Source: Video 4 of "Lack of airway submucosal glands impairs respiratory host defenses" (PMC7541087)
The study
The authors used CRISPR/Cas9 to disrupt EDA (ectodysplasin), a gene that initiates gland development, in pigs. They compare these EDA-KO piglets with wild-type piglets to test what submucosal glands do in airway defence, including mucociliary transport.

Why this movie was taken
It is part of an ex vivo transport test. A piece of trachea from an EDA-KO piglet is pinned flat, submerged in buffered saline at 37°C and treated with methacholine, which stimulates gland secretion. A single 500 µm tantalum sphere is placed on the surface. Confocal imaging, 10X lens, one panel: grey is reflected light, used to see the sphere and the tissue surface; red is 4 nm fluorescent nanospheres added to label mucus. In similar images the paper says the white spot in the middle of the field is reflected light. The clip covers 900 s, compressed to 32 s (distinct frames probably about 2 s apart). Scale bar 500 µm. A companion movie shows wild-type trachea.

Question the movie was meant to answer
What do the sphere and the labelled mucus do on the surface of this airway over time?

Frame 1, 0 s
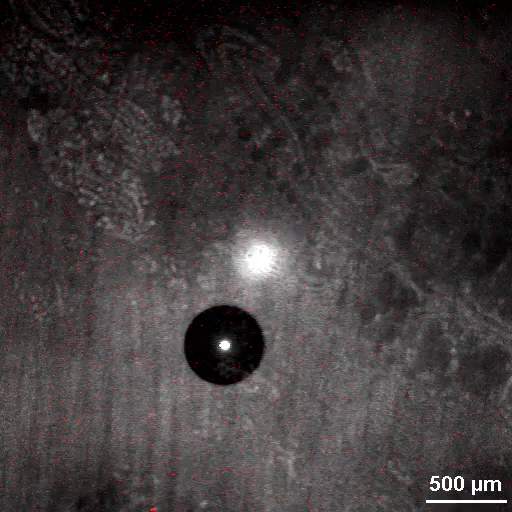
This is the inner surface of a newborn pig trachea, where ciliated cells beat in coordination to carry mucus and trapped particles toward the larynx. In wild-type pigs, methacholine acts on muscarinic receptors to make submucosal glands secrete liquid and mucus, largely MUC5B, which leaves the ducts as strands. Cilia pull on these strands, and a strand that catches a large object can drag it along. Goblet cells in the surface epithelium also release mucus, mainly MUC5AC in pigs, as thinner threads and sheets. Without EDA signalling the gland buds should not form, so this trachea should keep its cilia and goblet cells but lack gland strands.

The 500 µm tantalum sphere, far denser than saline and vastly larger than a cilium, tests whether what remains can move a heavy load. At the start it sits alone on the epithelium, with no labelled strand visible around it or leading from it. The nanosphere signal is only scattered specks, equally present over the opaque sphere, so most are probably detector noise or unbound particles rather than mucus on the tissue. Organised mucus is therefore not evident yet, although thin or unlabelled mucus could be missed. Cilia are not resolved at 10X, and one frame cannot show whether anything is moving.

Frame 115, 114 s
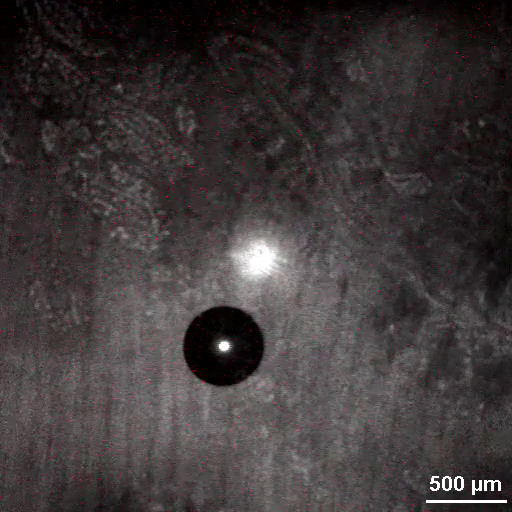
Cilia and surface mucus have not carried the heavy sphere away. Over about two minutes the sphere moves less than 10 µm, and the nanospheres still outline no strand. This fits a surface without gland strands, though it says nothing about whether the cilia are beating.

The airway is not fully still. Patches and ridges creep together without clear bursts, by about 90 µm in the most mobile region and 35–50 µm beside the sphere. Stage drift would shift the whole scene and the sphere equally, so the tissue is probably deforming and sliding beneath its load. Methacholine also contracts tracheal smooth muscle, and slow contraction or relaxation of the pinned tissue could cause this, while the dense sphere slips or rolls to stay in a low spot. An unlabelled surface film carrying the texture is less likely, because separate features keep their arrangement. At under 0.1 mm/min, this relative motion is far slower than the millimetres per minute typical of mucociliary transport.

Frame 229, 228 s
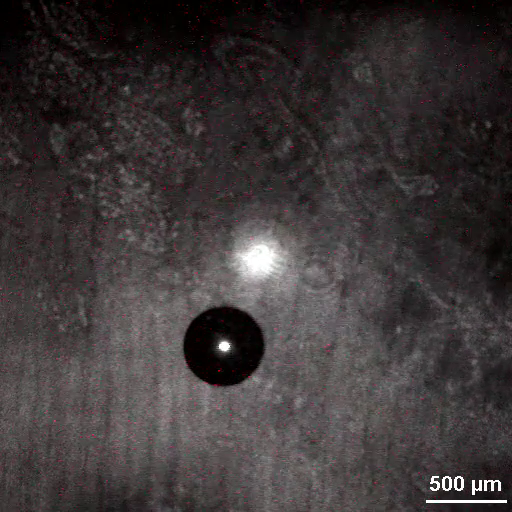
The airway surface is moving light material while the heavy sphere stays put. A compact nanosphere cluster enters the field at about 172 s, passes over the sphere near 182–184 s without sticking, and leaves the far side by about 202 s. It covers roughly 4 mm at an average of 140 µm/s, or 8 mm/min, which is a normal pace for mucociliary transport. Another cluster heads broadly the same way at 164–168 s. Saline driven by beating cilia is the likely carrier, although other currents in the dish cannot be excluded. On submerged wild-type pig trachea, nanospheres likewise flow quickly as single particles or small clusters (PMC13345036).

The sphere itself holds its place within a few micrometres through nearly four minutes, and no strand is marked around it or pulling on it. Flow passing around and over the load is therefore not enough to carry it.

The tissue creeps another 20–50 µm in the same direction as before, roughly half the previous distance and slowing. This fits smooth muscle approaching a new length after methacholine, or viscoelastic relaxation of pinned tissue.

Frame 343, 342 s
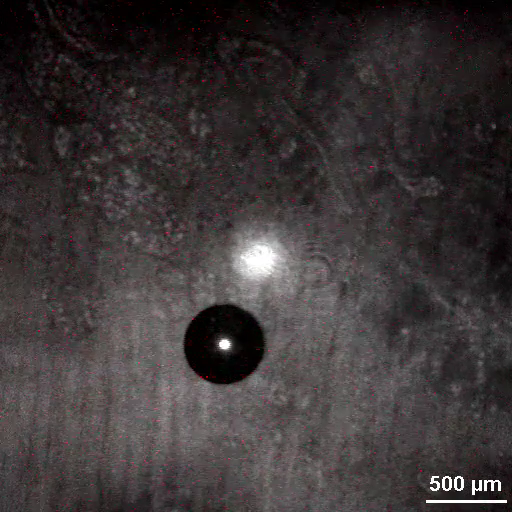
The airway still fails to transport the sphere, but it no longer holds it perfectly still. The sphere shifts by about 10 µm, mostly in one small step between 266 and 285 s, and then barely moves. The step runs against part of the tissue's creep and broadly the way the nanosphere cluster crossed the field earlier. A brief push from cilia or flow, or a tug by unlabelled mucus, could therefore have nudged it; a slight roll or slip on the deforming tissue remains possible. Sustained pulling should have carried it onward.

The tissue's creep slows again, to roughly 20 µm over this interval, which supports the earlier view of smooth muscle or passive pinned tissue settling toward equilibrium.

Nanospheres show as isolated flecks along one edge of the sphere in several frames, perhaps small bits of mucus touching it, but none persists or grows into a strand. Nearly six minutes in, labelled mucus has not formed a visible tether. The changing rings beside the central reflection are probably interference, not mucus.

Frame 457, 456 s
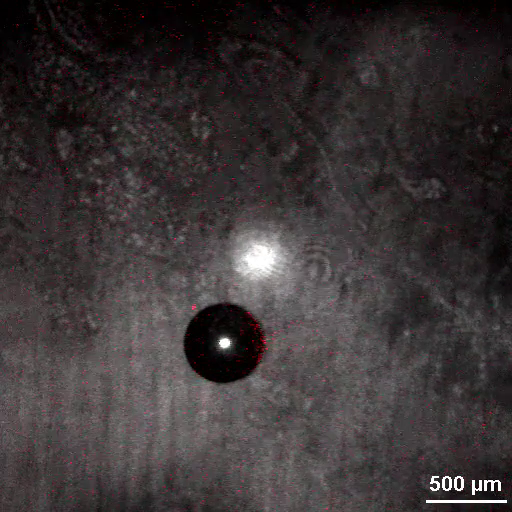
Labelled mucus now reaches the sphere and moves around it, yet the airway still cannot carry the load. From about 388 s, nanosphere signal gathers on one flank and then sweeps roughly a quarter of the way round the rim by 405 s, clockwise seen from above. From 452 s a second mass builds on the first flank. At 456 s it is the densest so far, a speckled crescent about 200–250 µm long with sparse flecks trailing just beyond it.

The mucus is probably goblet-cell material caught on this large obstacle. Its sweep means that it slides round the sphere, or that the sphere turns beneath it; the signal is still too faint to choose. Reflection in the metal could exaggerate the contact. No continuous strand leads away, and the sphere shifts by only about 4 µm.

Far from the sphere, more than a millimetre away, a faint straight thread begins to collect nanospheres from about 370–390 s. Goblet-cell mucus threads gather beads in this way on pig trachea (PMC8620232).

The tissue continues its slow creep, by 10–20 µm.

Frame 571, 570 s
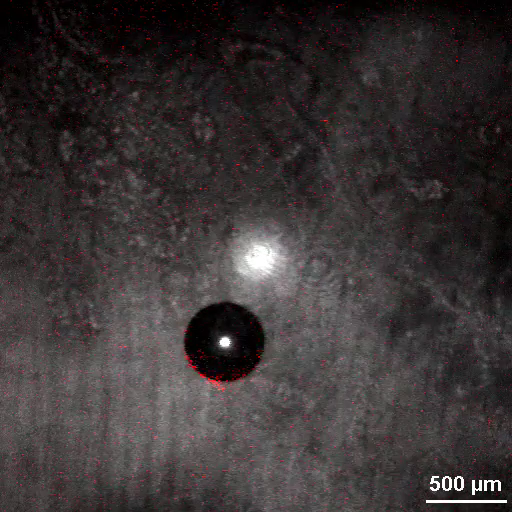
Mucus repeatedly travels round the sphere in the same direction, but the airway cannot turn this motion into transport. The mass on the flank at 456 s sweeps clockwise, seen from above, and fades on the other side by about 470 s. A compact clump repeats the route at 494–514 s. From 560 s the strongest crescent yet follows, with a tuft projecting outward; by 570 s they have swung a third of the way round the sphere.

A repeated route and direction argue against random contact or noise. Either mucus is pulled around a stationary obstacle, or it sticks to a sphere that is turning in place. Both need a steady drive, most simply from beating cilia. Reflection in the metal may still enlarge the signal.

A nanosphere cluster also crosses the field at 482–490 s without meeting the sphere, at over 200 µm/s and in broadly the same direction as the earlier one, so liquid is still being moved.

The sphere shifts by only about 10 µm, not toward the tuft, and the tissue barely creeps. Without visible long strands, goblet-cell mucus probably offers too little anchored, continuous material to gather pull from many cilia.

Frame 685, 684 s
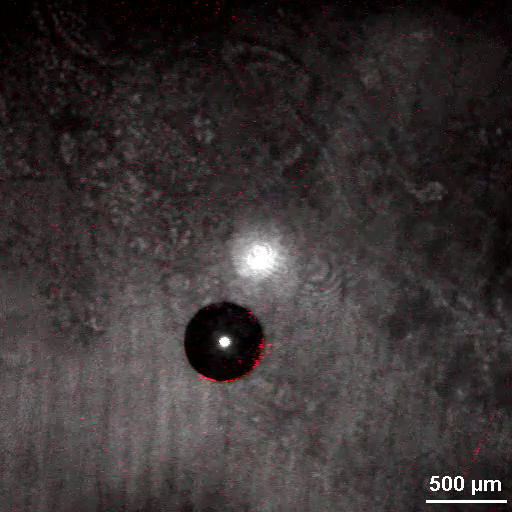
Mucus now circles the sphere regularly, while the load itself stays in place to within a few micrometres. Passes sweep clockwise, seen from above, around the same half of the rim, centred near 570, 596, 622, 646 and 668 s, or about every 26 s. This regular return is what mucus stuck to a slowly turning sphere would produce, and makes separate loose pieces arriving by chance less likely. The sphere is probably spinning in place, although mucus circulating around it would look similar.

The surface still moves lighter material. A short mucus strand, a few hundred micrometres long, enters the field at 646 s and sweeps past at over 100 µm/s, broadly the way the earlier clusters went. It seems to break up and is gone by 656 s, more than half a millimetre from the sphere, so this surface can move strand-like mucus that never catches the load.

The distant thread, now about 0.7 mm long, remains in place with no visible link to the sphere. It is probably goblet-cell mucus held at the surface. The tissue creeps only about 10 µm, so its settling seems largely finished.

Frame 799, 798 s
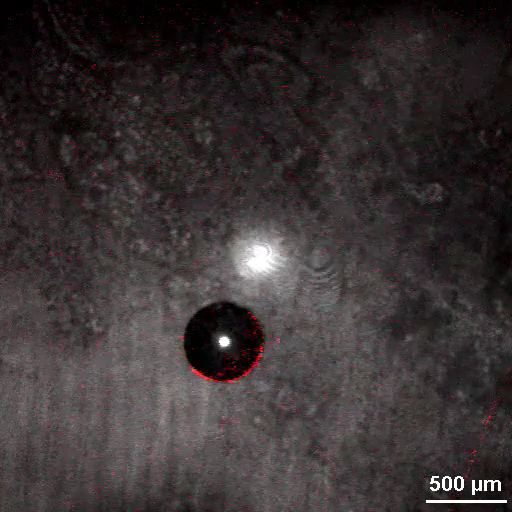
The sphere now appears to be spinning in place: the airway turns its load but does not carry it. A compact mucus clump about 130 µm wide moves along one flank at 752 s, round the rim by 760 s, and out of sight on the opposite side by about 768 s. Mucus reappears on the first flank by 774–779 s and repeats the route by 792 s. Passes recur every 26–28 s, and patches also cross the exposed face of the sphere in step with the rim. This fits mucus fixed to a sphere turning about a tilted axis better than loose pieces coming and going. A mucus coat slipping round a still sphere is the main alternative.

The clump travels at roughly 55 µm/s, about 3 mm/min, yet the sphere's centre moves only about 4 µm in this interval. If the motion is rotation, the underside moves roughly the way light particles stream across the tissue. Cilia beneath probably push that underside along, so force reaches the load as a turn rather than a pull. Mucus also builds up, covering nearly half the rim in most frames.

The distant thread, about 0.75 mm long, persists nearly stationary and unconnected to the sphere.

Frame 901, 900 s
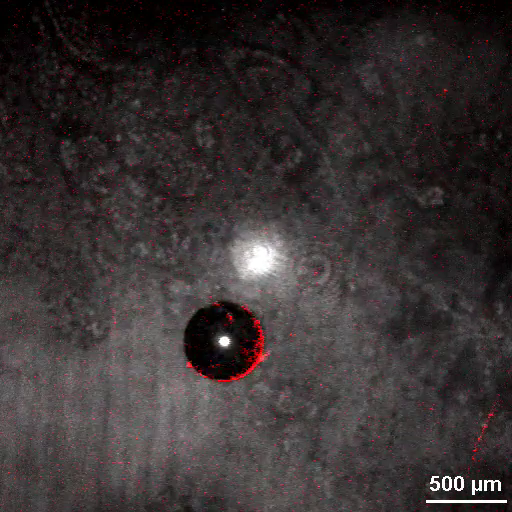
The sphere keeps turning on the spot with mucus stuck to it, and after 15 minutes the airway has not transported it; its centre again stays within about 5 µm. A separate mucus patch makes the turning clearest. It leaves the exposed face at one margin near 851 s, appears to return along the far rim at 857–863 s, crosses the face at 865–875 s and reaches the first margin again by 877 s. Rim and face move together about one tilted axis, with a turn taking about 26–32 s. A rotating coat on a still sphere is less likely but not excluded.

Mucus has accumulated into a broken band around more than half the rim, and its short tufts swing round with it. None extends into a strand, so no line of mucus spreads the load over a wide field of cilia. Local ciliary push probably spins the sphere while nothing drags it along.

The distant thread, now about 0.8 mm long and reaching the edge of view, stays in place without touching the sphere. Sticking and turning alone evidently do not move a heavy object. Lack of gland strands is the likely reason, but cilia are unresolved and this is one sphere, so attributing the failure to gland loss requires the wild-type comparison.

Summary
In this trachea, cilia and goblet cells should remain, but EDA loss should remove the submucosal glands and their mucus strands. The heavy sphere tests whether the remaining system can gather enough ciliary force to move a load. It does not: over 900 s the sphere's centre stays within about 30 µm, without sustained travel. The surface still moves light material. Nanosphere clusters cross the field at about 140–240 µm/s (174–200 and 482–490 s), one passing over the sphere, and a short strand sweeps past at 646–654 s. Meanwhile the tissue creeps up to 200 µm or more, mostly before 230 s; smooth muscle responding to methacholine or relaxation after pinning could explain this. Mucus flecks touch the sphere from about 340 s. From about 390 s mucus sweeps round the rim, always in the same direction, and from about 570 s it returns roughly every 26 s. Later, patches cross the sphere's face in step with the rim. The sphere is therefore probably spinning in place with mucus stuck to it. By 900 s a broken band covers more than half the rim, but no long strand is attached to the load.

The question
The movie clearly answers whether this sphere is carried: it stays essentially in place at 0, 228, 456, 684 and 900 s. Labelled mucus collects on it and circles it (494–514, 750–768 and 847–877 s), probably because the sphere turns, but no visible strand tethers or drags it. In the wild-type companion, a strand-bound sphere is pulled away at about 140 µm/s. Unlabelled mucus would be missed here, and reflection in the metal may enlarge the rim signal. The movie does not show why transport fails. Lack of gland strands is the expected cause, and on wild-type trachea labelled strands gather around such spheres before they move (PMC13345036). Cilia are unresolved, and more spheres are needed.

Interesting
1. The load appears to spin instead of travel, once in about 26–32 s (700–900 s). The repeated circling is certain; that the metal itself turns is likely. Cilia pushing the underside could cause it, since the fitted motion carries the underside roughly the way light particles stream. A sphere with a visible mark, and ciliary inhibition, would test this.

2. A nearly stationary thread collects nanospheres far from the sphere from about 370–390 s and is about 0.8 mm long by 900 s. Without glands, it could be goblet-cell mucus anchored at its source, or residual gland mucus. I am moderately confident it is mucus, but unsure of its origin. MUC5AC and MUC5B staining, with serial histology beneath it, would test this.

3. Light clusters move at millimetres per minute while the sphere does not (174–200 s). This suggests that liquid transport survives and that coupling to a large load is what fails. The contrast is clear; ciliary drive is an inference. Repeating with cilia stopped would separate it from currents in the dish.

